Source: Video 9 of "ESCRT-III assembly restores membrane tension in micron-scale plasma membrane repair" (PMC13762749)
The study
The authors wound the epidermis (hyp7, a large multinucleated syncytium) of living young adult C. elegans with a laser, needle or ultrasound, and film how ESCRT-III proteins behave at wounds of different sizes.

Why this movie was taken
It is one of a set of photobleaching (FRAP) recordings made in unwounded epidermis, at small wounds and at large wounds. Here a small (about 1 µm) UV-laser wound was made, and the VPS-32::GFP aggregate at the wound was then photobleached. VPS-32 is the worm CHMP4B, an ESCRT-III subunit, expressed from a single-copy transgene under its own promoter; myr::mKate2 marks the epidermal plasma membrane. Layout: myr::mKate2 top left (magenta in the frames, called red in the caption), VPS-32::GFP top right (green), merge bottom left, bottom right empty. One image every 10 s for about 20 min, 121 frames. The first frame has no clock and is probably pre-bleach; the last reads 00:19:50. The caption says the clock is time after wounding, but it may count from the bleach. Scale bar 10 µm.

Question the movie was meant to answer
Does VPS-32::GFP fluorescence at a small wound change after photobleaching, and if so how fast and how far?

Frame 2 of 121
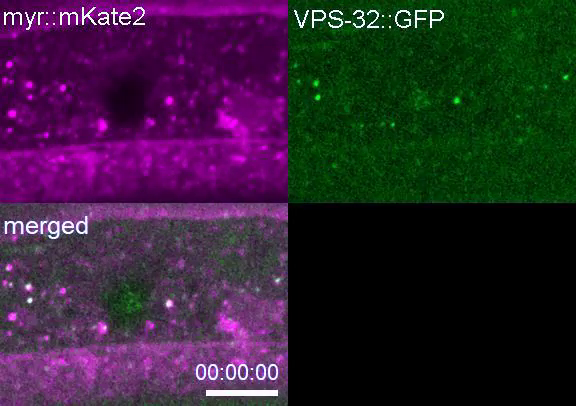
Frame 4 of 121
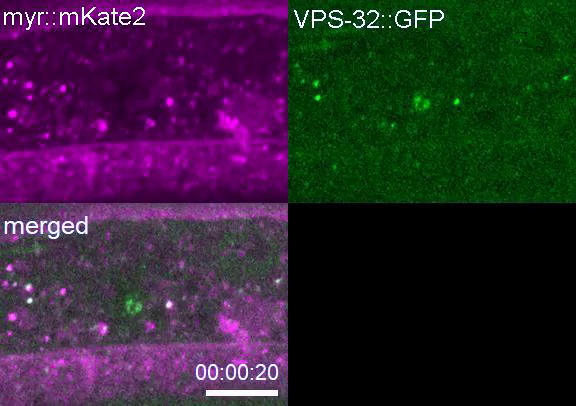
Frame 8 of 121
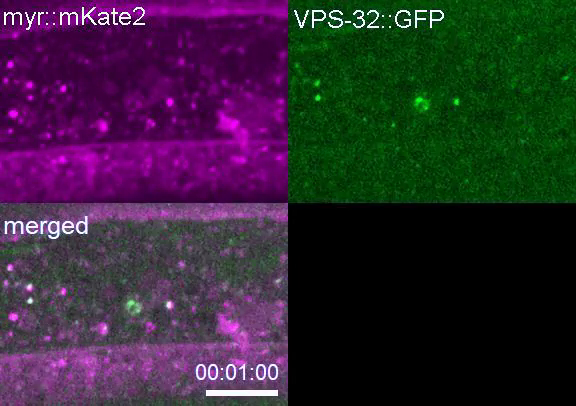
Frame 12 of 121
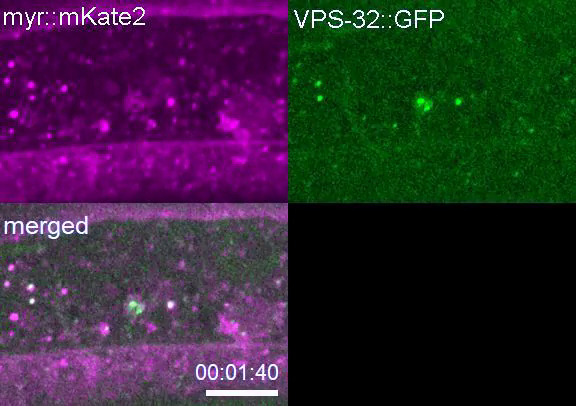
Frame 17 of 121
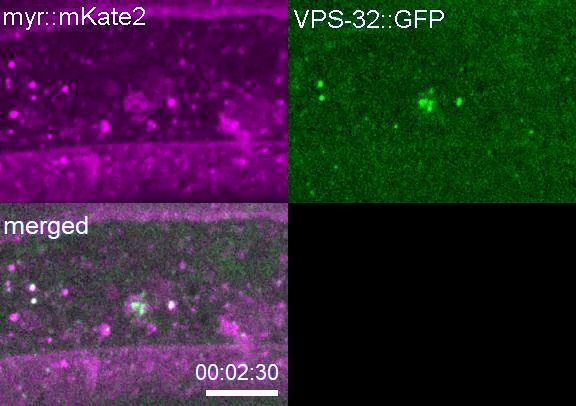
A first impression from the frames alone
ESCRT-III refills as lobes around a dim centre, and the centre fills minutes later. Frames: a lobed ring is back by 20 s (frame 4). Uneven lobes follow (frames 8-17), then a cleft pair (frames 21-26), a V (frames 31-41) and a nearly solid heart only by about 510-540 s (frames 53-56). Before the bleach the cluster was dense and filled. The rim and centre therefore regain signal on clearly different time scales. Inference: exposed or rim filaments may exchange quickly while the core is stable, or new polymer may grow inward as the wound closes. Deeper bleaching of the centre and existing filaments packing together are live alternatives. A single recovery curve for the whole cluster would hide this structure.

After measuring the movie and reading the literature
Bleached repair protein returns first as broken ring
In one bleached worm-skin wound, a repair protein returned first as a broken ring with a dim middle that lasted about a minute, after which bright lobes shifted and their gaps closed over roughly five minutes; the cause is untested.

Two limits come first. This is one wound in one animal (1 of 1 small-wound FRAP movies), and the tests that would decide the cause (an unclipped stack, bleaching rim or centre alone, replicates) cannot be run here. Figure 3, which shows this experiment, could not be opened.

The worm epidermis answers a micron-scale puncture by gathering VPS-32, an ESCRT-III subunit. Here that cluster was bleached and refilled. The first reader saw lobes around a dim centre that filled only after about nine minutes, and suggested a quick rim and a stable core.

The early ring is real. In frames 3-9 (10-70 s) the dim spot is about half as bright as its surroundings 0.6-0.8 µm away (30 v 91 counts at frame 5; noise 7.6). A second measure finds a closed hole in 5 of 5 frames, 3-7. The frames checked up to frame 8 are not clipped.

When the centre fills depends on what is followed. At the fixed place of the hole the signal is nearly level by 100-120 s. The gap between the two brightest lobes stays visible longer: its ratio to the second peak rises unevenly from 0.40 to 0.66 at about 4 minutes and 0.92 at 5-6 minutes. That is earlier than nine minutes, but it is minutes. The gap moves about 0.7 µm in the tissue frame; a neighbouring punctum shares roughly half of this, so whether it is the original gap is undecided.

The reference is weak. The pre-bleach frame and most frames after 90 s are clipped. Brightening the ring two- or threefold still leaves its hole visible, while the real pre-bleach cluster shows none, so bleached VPS-32 may have sat in the gap. Red is evenly bleached and the contrast grows after the bleach, which argues against uneven bleaching alone; the centre was nevertheless already lower at frame 2.

My preferred reading, at about 50%, is that separate VPS-32 patches refill fast, then shift and merge. It is an inference. A slower core remains possible. The membrane marker shows no hole during the ring phase and is patchy only later. In the one comparable unbleached wound there is no ring (0 of 1).

The paper reports complete recovery with t½ below two minutes for the whole site; our clipped estimate is about 110 s. Its text describes coalescence at large wounds but no inner structure at small ones. ESCRT-III turnover is well known, and CHMP2B focusing around a wound plug is described. What is left as new is a brief ring in one wound.

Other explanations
1) Slower core, faster rim (first reader). For: pre-bleach looked filled, and a clipped copy of the ring would keep its hole; the lobe gap takes about 5 min to level. Against: the fixed hole position levels by 100-120 s; filling is uneven; lobes are not a stable rim. About 20%; neither shown nor excluded.

2) Deeper bleaching of the centre. For: at f2 the centre is already lower, 24 v 34; GFP bleach depth cannot be normalised. Against: red is bleached evenly across the cluster (0.11-0.13 out to about 9 px), and the difference grew from 10 to 61-63 counts by f5-6. About 12% as main cause.

3) Inward polymer growth as the wound closes. For: ring then fill. Against: cleft opens to one side; no ring stage in 0 of 1 unbleached wound. About 8%.

4) Focus, tilt or projection. Methods give 0.5 µm z-steps but do not say whether the movie is a projection. No z-stack: cannot be tested. About 10%.

5) Display clipping alone: excluded for f3-8 (unclipped); limits everything after f10.

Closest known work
Nearest: PMC13762749 (source, opened): same movie; fast, complete whole-site recovery, and coalescing puncta at large wounds. Left as new: only the about one-minute ring and the lobe gap within one small wound.
PMC13374510 (opened, passages): CHMP2B at human laser wounds covers a broad area around an annexin plug, then focuses to a point; CHMP4B is co-recruited. Initial recruitment; no FRAP in the passages read.
PMC5665648 (opened, passages): ESCRT-III on yeast endosomes exchanges continuously with Vps4; diffraction-limited spots, no spatial FRAP in the passages read.
PMC10445733 (opened, passages): CHMP4B FRAP at midbodies; whole-midbody curves.
PMC9023468 (abstract only, not opened): Snf7 turnover by high-speed AFM in vitro.
Mierzwa et al. 2017 was seen only as a citation in PMC10445733. Searches for rim-versus-core ESCRT-III recovery found none; the search covers titles and abstracts only.

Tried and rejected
Clipping as the whole cause of the ring: rejected. Merge panel as unclipped GFP: it clips too. First registration attempt failed on a library argument. Video 10 as rim/core comparison: unusable. Video 5 as edge-first evidence: looked ring-like, but is brightest at the wound point. Closed-hole depth after f8 misses open clefts, so the lobe saddle was used. My own first claim that the later clefts are definitely elsewhere is withdrawn: a neighbouring punctum shares about half of the shift.

